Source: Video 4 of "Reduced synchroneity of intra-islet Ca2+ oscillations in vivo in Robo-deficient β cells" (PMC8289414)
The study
The authors use mice in which Robo1 and Robo2 are deleted only in β cells (Robo βKO), a model previously reported to have altered sorting of endocrine cell types within the islets of Langerhans. They image β cell calcium in islets inside the intact pancreas of living, anaesthetised mice and compare them with control mice.

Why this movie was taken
It shows one Robo βKO islet after glucose elevation. Red is nuclear H2B-mCherry, a β cell lineage tracer. Green is the calcium sensor GCaMP6s (brighter when calcium rises), delivered by AAV8 under an insulin promoter; its expression is mosaic, so not every β cell carries it. Glucose was injected intraperitoneally and recording began once blood glucose exceeded 200 mg/dL. Multiphoton z-stacks of eight slices, 8 µm apart, were taken at about 0.1 Hz over about 10 min; whether the frames show a projection or a single plane is not stated. Single panel; printed clock in min:s, 00:00 to 09:50. Scale bar 100 µm.

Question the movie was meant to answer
How does β cell calcium behave over time across this islet under elevated glucose, and how does activity in different cells and regions compare?

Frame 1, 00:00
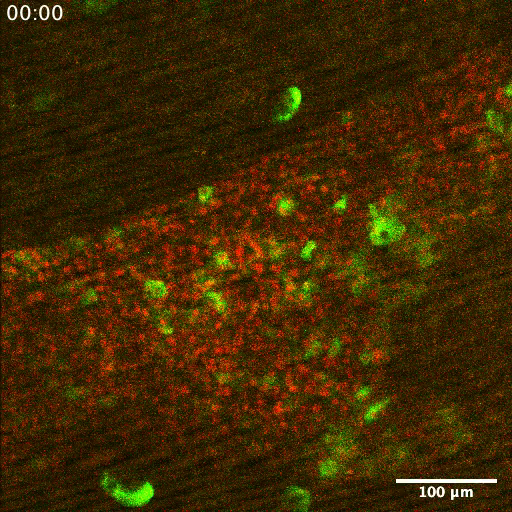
The β cells of this islet form a large, irregular field of mCherry-tagged nuclei, several hundred micrometres across, that stays in place within the pancreas with its blood supply intact. Normally, β cells take up and metabolise glucose, the resulting rise in ATP/ADP closes KATP channels, and the membrane depolarises. Calcium then enters through voltage-gated channels and triggers insulin release. In normal mouse islets, connexin36 gap junctions pass depolarisation between touching β cells, so calcium rises in near synchrony or as waves. Losing Robo in β cells disturbs how endocrine cell types sort, and non-β cells between β cells could interrupt those contacts. The movie asks whether β cells here still pulse together.

Blood glucose is already above 200 mg/dL, so the β cells should be stimulated. GCaMP6s is clear in only scattered single cells and small clusters among many nuclei without obvious sensor, as mosaic delivery predicts. One frame cannot separate high calcium from high sensor expression, so a dim cell is not necessarily silent. The intense crescent-shaped profiles beyond the dense nuclei show no clear mCherry nucleus and are larger than typical β cells. They may be off-target expression or autofluorescent exocrine or stromal cells, so I would not count them as β cells yet.

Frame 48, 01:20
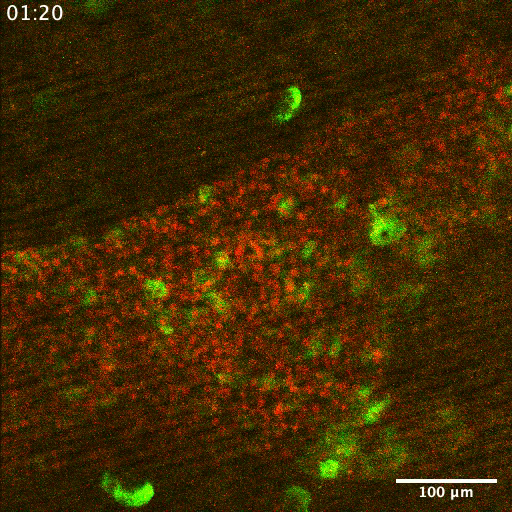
The β cells are not pulsing as one unit: over these 80 s, calcium drains slowly from some regions while it rises in another. GCaMP6s dims gradually in several small cells in the upper and central islet, and in a cell cluster at the far upper end. At the opposite, lower margin, one rounded cell dims for about 40 s, gives a short pulse at 01:00, falls back at 01:10, then brightens sharply by 01:20 to become one of the strongest signals there. An elongated neighbour roughly 75 µm away dips and recovers over the same period, so these two may share local drive.

The mCherry nuclei stay in place, and the crescents and large ring-shaped profile hold steady, so a global change in focus or illumination is unlikely. That steadiness also supports leaving the crescents out of the β cell count. Opposite changes fit weakened coupling between regions, probably from interrupted β cell contacts, but a slow travelling wave or differing intrinsic rhythms remain possible. Sampling every 10 s or so would miss faster spikes.

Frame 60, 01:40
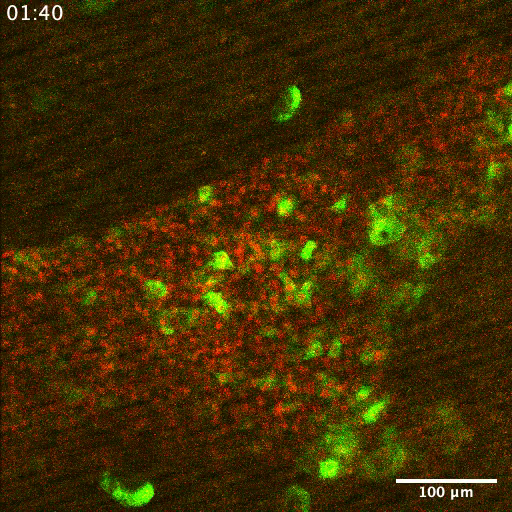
Calcium now rises together across much of the islet. By 01:30, within one 10 s sample, GCaMP6s brightens in many small cells of the upper and central islet, along the flank between the far upper cluster and the lower margin, and in the far upper cluster some 300 µm from the centre. Several of these cells dimmed earlier, and most keep climbing to 01:40. The onset suits membrane depolarisation opening voltage-gated calcium channels, followed by a sustained active phase.

The earlier reading of weakened coupling between regions now looks too strong: these regions can rise within one sampling step. The lower margin's rounded and elongated cells began their sustained rise at 01:20, about 10 s ahead. That is still slow for a coupled islet, because calcium waves in mouse tissue slices travel at roughly 50–140 µm/s (PMC3855743). A set of sensor-bearing cells on the inner side of the islet, away from the far upper cluster, does not join in, including one bright ring-like cell that has not changed since 00:00, so synchrony is partial. Surviving gap-junction paths probably help, but shared glucose or nerve input could also align separate groups. The crescents hold steady, arguing against a global brightness change.

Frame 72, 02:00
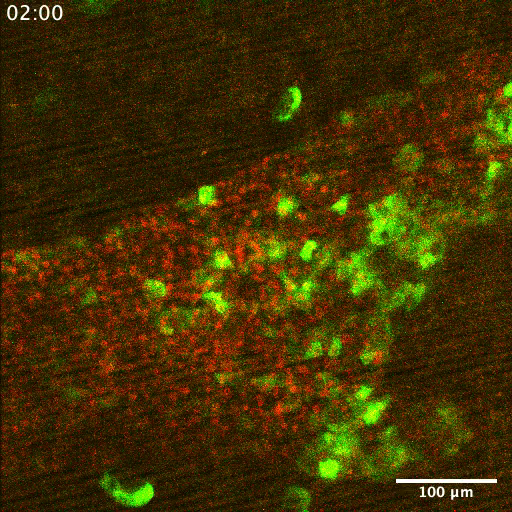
The β cells now split into two groups with opposite phases. Over the first 10 s, GCaMP6s brightens further in the central cells while the flank between the far upper cluster and the lower margin stays level or dims. Over the next 10 s the centre falls back and calcium rises along that flank, including the lower-margin cells and far upper cluster. The shared rise at 01:40 was therefore brief and did not become islet-wide synchrony.

A wave spreading outward from the centre could produce this order, but roughly 100 µm in 10 s would be slow for a coupled mouse islet, and the flank had been active earlier. Locally coupled groups that link weakly to one another seem likelier. One cell at the upper islet edge brightens as the centre dims, so neighbourhood alone does not set timing.

The ring-shaped profile itself stays at its earlier level while the cells packed around it brighten, and the mCherry nuclei keep their place and sharpness, so the flank's rise is a calcium change. Faint profiles along the islet's outer edge brighten with the flank and are probably β cells slightly out of focus.

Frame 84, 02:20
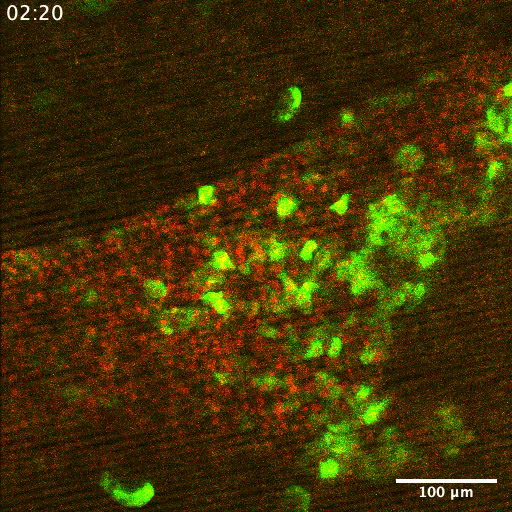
Calcium climbs again in the central β cells in stages, and by 02:20 most of the islet has joined. At 02:10 GCaMP6s is brighter in the main central cells, while the flank and lower margin ease below their 02:00 level. At 02:20, within one sample, about two-thirds of the sensor-bearing sites brighten: the central cluster nearer the flank, a neighbouring pair below it, the flank itself, the far upper cluster and the lower-margin cells, which regain roughly their 02:00 level. This second central rise follows the peak near 01:50 by about 30 s, which suggests repeated bursts of voltage-gated calcium entry, though two rises do not establish a rhythm.

The earlier division into two opposite-phase groups was too simple, because the groups can separate for a sample or two and then share a rise. Several weakly linked groups with shifting timing seem likelier, although 10 s sampling cannot exclude a slow wave. The inner-side cells that stayed out at 01:40 still change little, so even this broad rise does not engage every sensor-bearing β cell. The crescents and nuclei are unchanged, so the dip and recovery at the lower margin are calcium changes.

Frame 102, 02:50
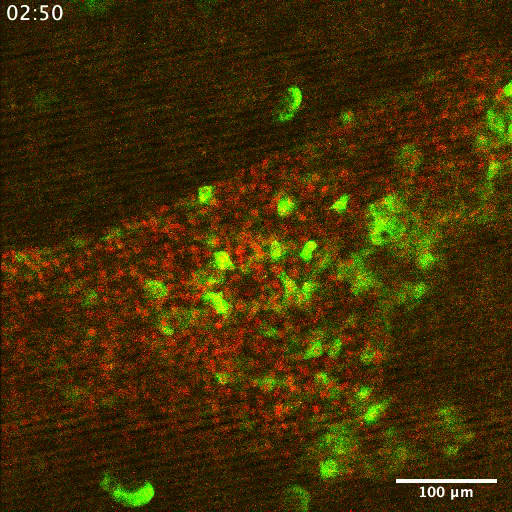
Calcium stays high in the flank until 02:40, then falls across much of the islet within one sample. GCaMP6s dims first, by 02:30, in one of the pair below the central cluster and slightly in the cluster itself, while the flank, far upper cluster and lower margin hold near their 02:20 level. At 02:50 about half of the sensor-bearing sites drop: the cells around the ring-shaped profile in the compact upper-flank cluster, the rest of the flank, the far upper cluster and the lower margin. Closing voltage-gated channels as the membrane repolarises, plus calcium extrusion, would probably produce this fall.

Most central cells barely change at 02:50, so although one of the pair left early, this active phase ends in the flank before it ends in the centre. That argues against a fixed centre-to-flank order and fits groups that leave a shared active phase separately. A small cell below the central pair brightens as its neighbours dim. The ring-shaped profile inside the compact cluster stays bright, but it has held that level throughout and so does not report β cell calcium. The crescents and nuclei also hold steady, so the fall is not a depth change.

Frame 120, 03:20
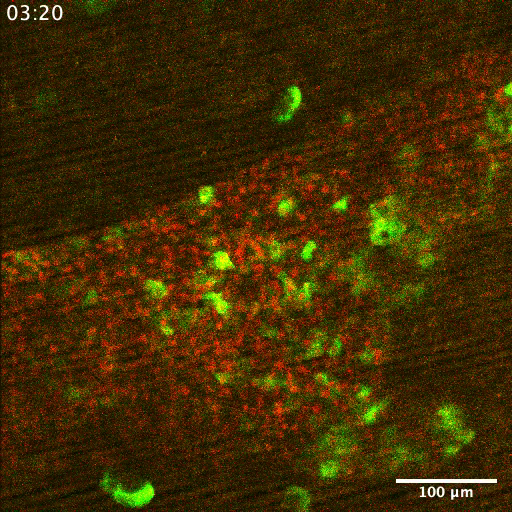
Calcium keeps falling across most of the islet, but the lower margin first rebounds. At 03:00 GCaMP6s brightens in its cluster, the rounded cell and the elongated neighbour, then dims in all three over the next 20 s. The fall there at 02:50 was therefore not the end of that region's active phase. The flank keeps falling while the margin restarts, which supports separate local rhythms.

The flank, far upper cluster and central pair fade by 03:20, over tens of seconds. GCaMP6s itself usually decays within a few seconds, so this probably reflects gradual calcium decline or cells repolarising at different times. The brightest central cell and several upper-edge cells remain well above their starting level, so even now the β cells do not share one quiet phase. The ring-like inner cell is also bright, but it has not changed since the recording began.

The faint group beyond the lower flank brightens as the islet dims. It shows no clear mCherry nuclei, so its identity is uncertain. The crescents and the nuclear pattern hold steady, so the rebound is a calcium change rather than tissue movement.

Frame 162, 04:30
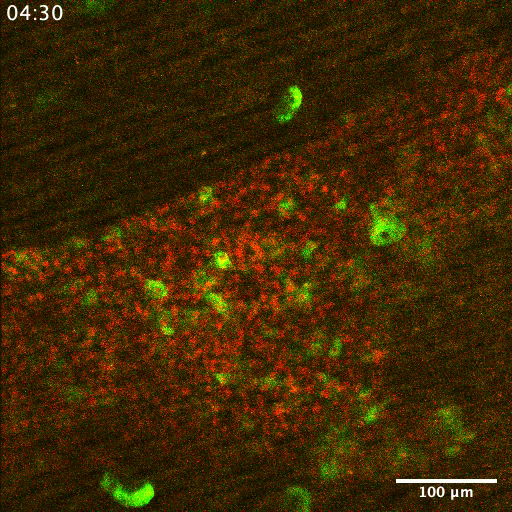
Calcium now settles toward a low level across most of the islet, the broadest quiet phase since the first rise. GCaMP6s declines gradually in the upper-edge cells, the inner upper cells, the flank and the far upper cluster. The lower margin falls later: its elongated cell and rounded neighbour are still bright around 03:50, then fade by 04:30. The group beyond them runs out of phase, brightening to a peak near 03:40 while the islet dims, then fading after 03:50.

No region of the main islet shows a clear new sustained rise, so the β cells share a low phase but enter it at different times. Fewer calcium-channel openings as KATP channels reopen could explain this. In other mouse islets, slow metabolic oscillations last minutes and can carry faster bursts (PMC8021717), so the earlier rises may have ridden on one. One central cell stays fairly bright, through persistent calcium or high expression. The ring-like inner cell is unchanged since 00:00, so it has taken no visible part in the active phase. The crescents and mCherry nuclei keep their brightness and sharpness, so neither bleaching nor a depth change explains the quiet phase.

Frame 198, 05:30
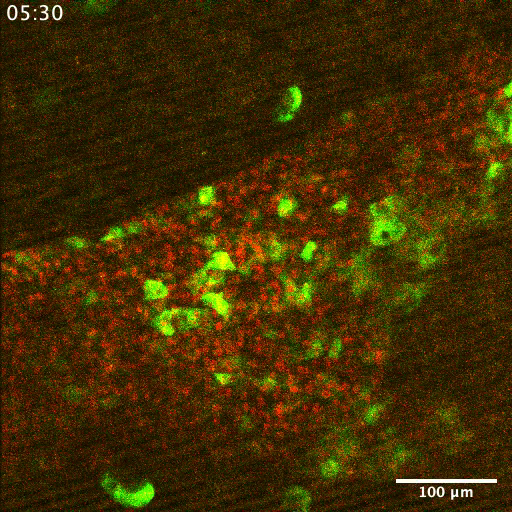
Calcium returns in two bursts after the quiet phase, and the second recruits β cells that had barely changed since the recording began. By 04:50 GCaMP6s rises in the central, upper, flank and far upper cells together, so the islet had paused rather than lost its glucose response. The centre then eases over 05:10–05:20 while the flank and far upper cluster stay at their peak. At 05:30, within one sample, the centre climbs more strongly, and the bright ring-like inner cell, the curved group below the centre and a row along the inner upper edge join it. Metabolic closure of KATP channels probably restores the drive for voltage-gated calcium entry. The newly active cells may have a higher glucose threshold, or may only now be reached through sparse gap junctions.

The shared start at 04:50 shows no resolved lag between centre and flank; the flank simply peaks later. This restart follows the one at 01:30 by about 3 min 20 s, compatible with a slow metabolic rhythm. The lower margin joins only weakly. Weak coupling or different local rhythms under a shared slow drive would fit. The steady crescents and nuclei argue against brightness or focus changes.

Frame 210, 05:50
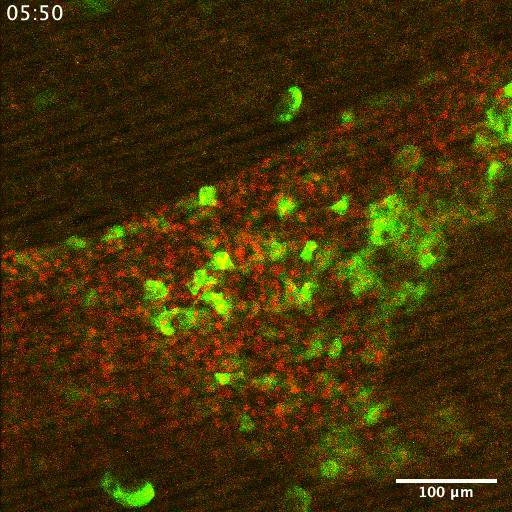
Calcium rises through the flank about 20 s after the strong central rise at 05:30, while the centre stays active. At 05:40 the flank is slightly dimmer. By 05:50, within one sample, GCaMP6s brightens in the compact upper-flank cluster, the cells below it and the far upper cluster. The flank had already been active at 05:10–05:20, before this central burst, so its rise may be the next burst of its own rhythm rather than a delayed response to the centre. The active phases overlap, so the groups are offset rather than opposite.

A central cell beside the brightest one also joins late, so timing differs even between near neighbours, and a small, previously quiet cell lower in the islet brightens too. The lower margin dims at 05:40 and regains only a little more than its earlier level, so it remains a weak participant. Late depolarisation through sparse gap-junction paths could explain the offset, as could independent local rhythms. The crescents, ring-shaped profile and nuclei hold steady, so the flank's rise is a calcium change.

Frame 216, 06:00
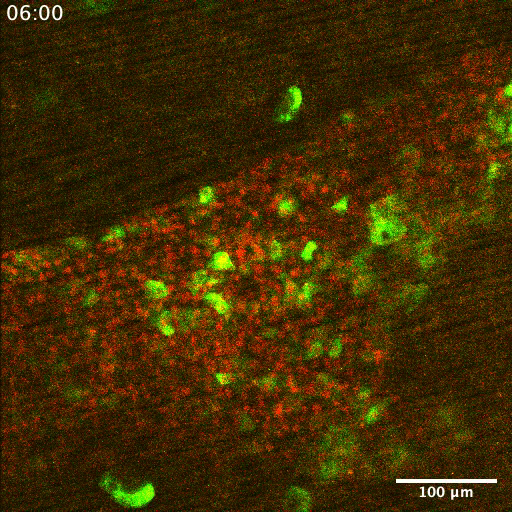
Calcium falls almost everywhere only one sample after the flank's rise, so that burst was brief. About three-quarters of the sensor-bearing sites dim at 06:00 and none clearly brightens. GCaMP6s drops in the cells of the compact upper-flank cluster by about a third, in the cells below it, the far upper cluster and the lower margin's rounded cell. It also drops in the late-joining central cell, the curved group below the centre and the inner cells that joined at 05:30. The brightest central cell looks unchanged, but its signal is near the top of the displayed range, so a dip there could be hidden.

Channel closure on repolarisation, with calcium extrusion, would probably clear calcium this fast. Groups that rose in sequence now fall together, which fits weakly coupled bursts better than a wave with a fixed delay.

The ring-shaped profile inside the compact cluster stays bright, as it has all along, so it is not a β cell group lingering in the active phase. With the crescents and nuclei also unchanged, the fall is a calcium change rather than a depth shift.

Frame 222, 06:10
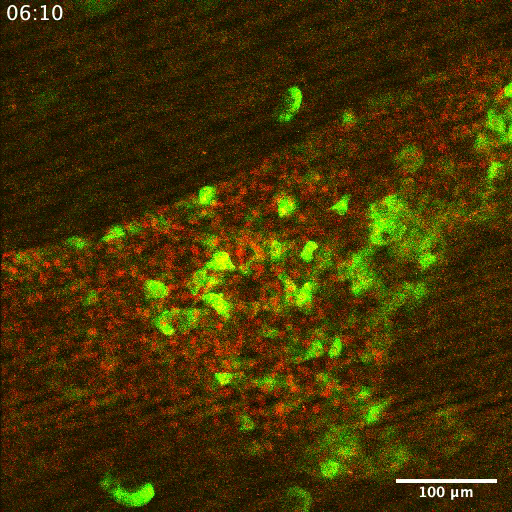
Calcium rises again within one 10 s sample across the flank, far upper cluster, much of the centre and the lower margin, the broadest joint rise so far, with well over four-fifths of sensor-bearing sites taking part. GCaMP6s brightens in the compact upper-flank cluster and the cells below it, the curved group below the centre, the inner cells, the paired cells toward the lower islet and the lower margin's rounded cell. No centre-to-flank delay is resolved this time, so the lag is not fixed. A shared depolarisation, passed through surviving gap junctions or driven by common glucose or nerve input, could reopen voltage-gated channels in all these groups.

The brightest central cell barely changes, although its signal is close to the top of the displayed range and could hide a rise. The recently recruited inner cells follow the same pulse, so they are now tied to the rest of the islet.

The 06:00 fall now looks like a one-sample dip rather than the end of the flank burst. Faint edge profiles brighten with the flank again while the crescents and nuclei stay unchanged, so they probably report β cells slightly out of focus.

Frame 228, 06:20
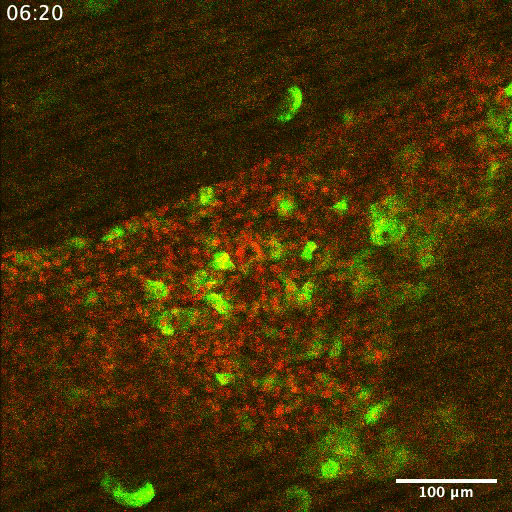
Calcium drops again within one sample across the same groups that rose together at 06:10, so that joint rise was a brief pulse. GCaMP6s dims in about four-fifths of sites: the compact upper-flank cluster and the cells below it, the outer flank, the far upper cluster, the inner cells and the paired cells toward the lower islet. Near-simultaneous repolarisation, closing voltage-gated channels, would explain this. These regions can therefore share an ending as well as an onset, despite their earlier lags.

The coordination is still partial, because the lower margin's rounded and elongated cells hold or brighten slightly while the rest falls.

The 06:00 fall, which I called a one-sample dip in a continuing burst, may instead have separated short bursts. High, low, high and low in successive samples is the fastest rhythm 10 s sampling can show, so the true bursts may be quicker. In mouse slices, fast calcium oscillations last about 2–15 s and recur about five times a minute (PMC8021717). The crescents, ring-shaped profile and nuclei are unchanged through all four samples, so the alternation is calcium and not tissue motion.

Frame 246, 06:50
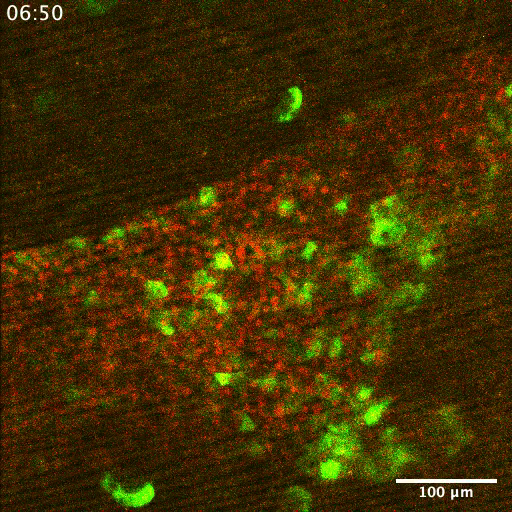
Calcium now builds along the flank and lower margin while the centre eases, so activity is again out of phase across the islet. The lower margin moves first: GCaMP6s brightens in its rounded and elongated cells at 06:30, then dims at 06:40. By 06:50, within one sample, both cells brighten strongly, along with the lower-margin cluster, the compact upper-flank cluster, the flank cells below it and several cells in the lower part of the islet. Renewed voltage-gated calcium entry would produce this rise.

The curved group below the centre and an elongated central cell are dimmer than at 06:20, though the brightest central cell stays high. The far upper cluster also dims, although it often rose with the flank before, so I paired those two too firmly. Shifting partnerships fit sparse coupling between local groups with their own rhythms better than one fixed wave path.

The faint group beyond the lower flank brightens too, so it may share the lower islet's drive. The crescents and nuclei hold steady, so these opposite changes are not produced by a depth shift.

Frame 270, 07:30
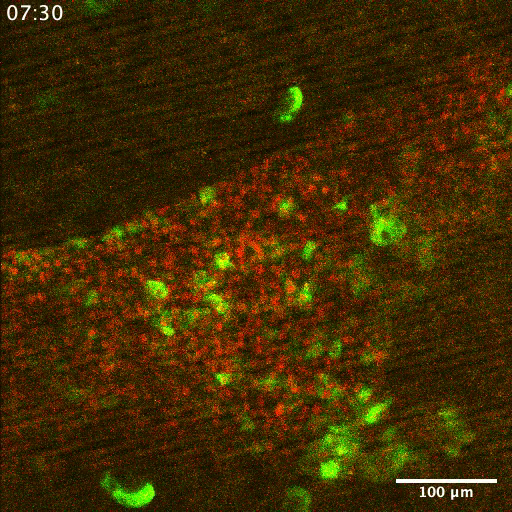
Calcium drains from most of the islet again, starting in the flank, so the burst there at 06:50 was brief. At 07:00 GCaMP6s dims in the flank while several central and upper-edge cells give a small pulse of their own, and by 07:10 both are falling. The lower margin falls more slowly: its elongated cell and cluster dim, partly recover at 07:20, then ease again, while its rounded cell stays bright. Repolarisation and calcium extrusion probably end each group's burst separately, as weak coupling predicts.

The brightest central cell, high since before 06:00, also dims by 07:30, so its earlier brightness was not expression alone. The inner cells that joined at 05:30 stay well above their earlier silent level and the lower margin remains active, so this quiet phase is incomplete. It follows the 04:30 low by about three minutes, compatible with a slow metabolic oscillation, though two lows do not prove a period.

The ring-shaped profile beside the flank does not take part in the fall, as expected of a structure that does not report β cell calcium. The crescents and nuclei stay unchanged, so the flank's loss is real.

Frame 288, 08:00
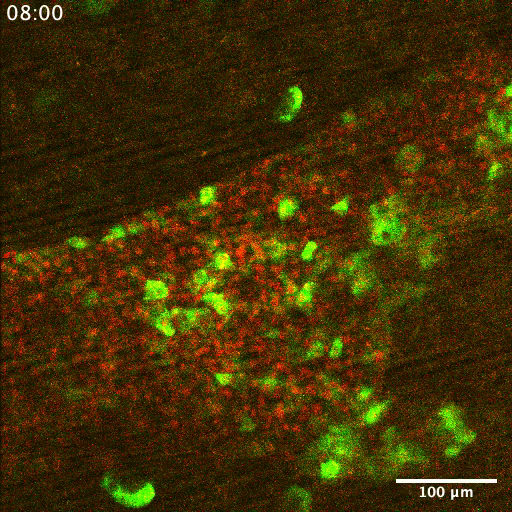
Calcium returns across most of the islet in one strong joint rise, ending the quiet phase about 30 s after 07:30. The outer regions move first: by 07:50 GCaMP6s has brightened strongly in the group beyond the lower flank and clearly in the flank and far upper cluster, while the centre stays low. By 08:00, within one sample, the central, inner and upper-edge cells and the far upper cluster all brighten sharply, and the flank rises more modestly. Renewed KATP closure probably lets these groups reach threshold together, with gap junctions or shared input aligning them.

This restart follows those near 01:30 and 04:50 at intervals of about 3 min 20 s and 3 min 10 s, which strengthens the case for a slow metabolic drive. Its flank-before-centre order again argues against a fixed centre-to-flank path. The lower margin barely changes, its rounded cell already bright, so participation remains partial.

The group beyond the flank may be excitable β cells after all, though its nuclei remain unclear. The crescents and nuclei are unchanged, so the joint rise is a calcium change.

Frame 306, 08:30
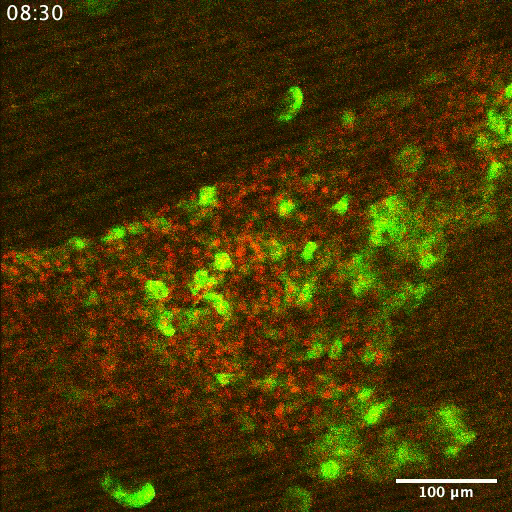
Calcium climbs through the flank in steps while the centre flickers, so the flank reaches its peak about 30 s after the centre's joint rise at 08:00. At 08:10 GCaMP6s brightens in the flank, while many central and inner cells, upper cells and the paired cells toward the lower islet dim. By 08:20 much of the centre recovers and the cells around the ring-shaped profile fill in. At 08:30 both regions are active, the far upper cluster is brighter, and one upper cell remains below its 08:00 level.

The central dip and recovery look like short bursts on a sustained high phase, with KATP channels probably mostly closed and voltage-gated channels reopening. The flank began rising at 07:50, before the centre, so its late peak reflects a slower climb rather than a delayed start. Sparse coupling or a slower local rhythm could cause it. The lower margin's rounded cell eases until 08:20 but remains bright.

Faint edge profiles brighten in step with the flank while the crescents and nuclei stay the same, so the flank's gain is a calcium change.

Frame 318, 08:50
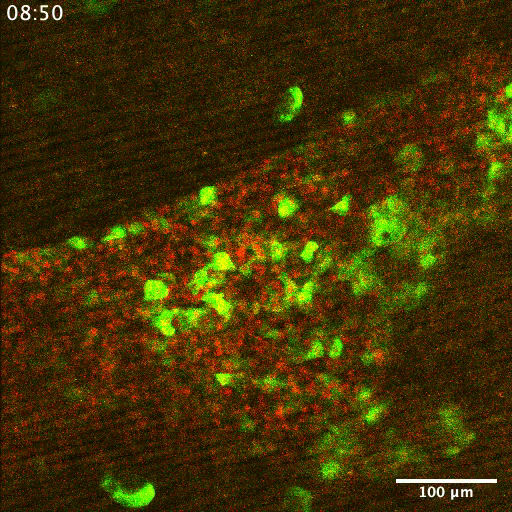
Calcium moves in opposite directions again: the lower margin winds down while the centre enters a stronger burst. At 08:40 GCaMP6s dims in the lower margin's rounded and elongated cells, its cluster and the group beyond the lower flank, and the flank eases. The rounded cell keeps falling at 08:50, ending the long bright phase it had held since 06:50. By 08:50, within one sample, the central cells, the curved group below them, the inner upper-edge row, several upper cells and the paired cells toward the lower islet brighten. The flank and far upper cluster regain only part of what they lost.

Repolarisation probably ends the margin's burst while voltage-gated channels reopen in the centre, where KATP channels likely remain mostly closed. The inner cells that first joined at 05:30 now reach some of their highest levels, so their recruitment is still growing. The flank's full activity at 08:30 was brief, and the centre can burst strongly with only a partial flank response, which fits groups with separate fast rhythms under a shared slow drive. The crescents and nuclei hold steady, so these opposite trends do not come from tilt or depth.

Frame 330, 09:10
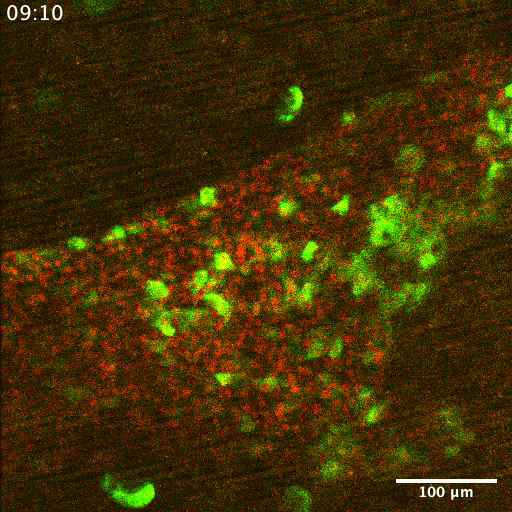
The central and inner burst ends just as the flank pulses again. Through 09:00 most central cells hold high, and the curved group, the ring-like inner cell and the inner upper-edge row climb further, to their strongest level so far. The flank holds at an intermediate level. By 09:10, within one sample, GCaMP6s drops in the curved group, the inner cells, an upper cell and the paired cells toward the lower islet. It rises in the compact upper-flank cluster, the outer flank and the far upper cluster. Repolarisation probably closes voltage-gated channels in the inner islet while more open in the flank.

The flank's peak follows the central onset by about 20 s, as after 05:30, although the flank also rose slightly with the centre at 08:50. A slow wave or delayed recruitment through sparse contacts could produce this lag, as could separate rhythms.

The brightest central cell and one upper-edge cell stay bright, and the lower margin keeps falling. Steady crescents and unchanged nuclei across centre, flank and lower islet argue against global dimming or tilt.

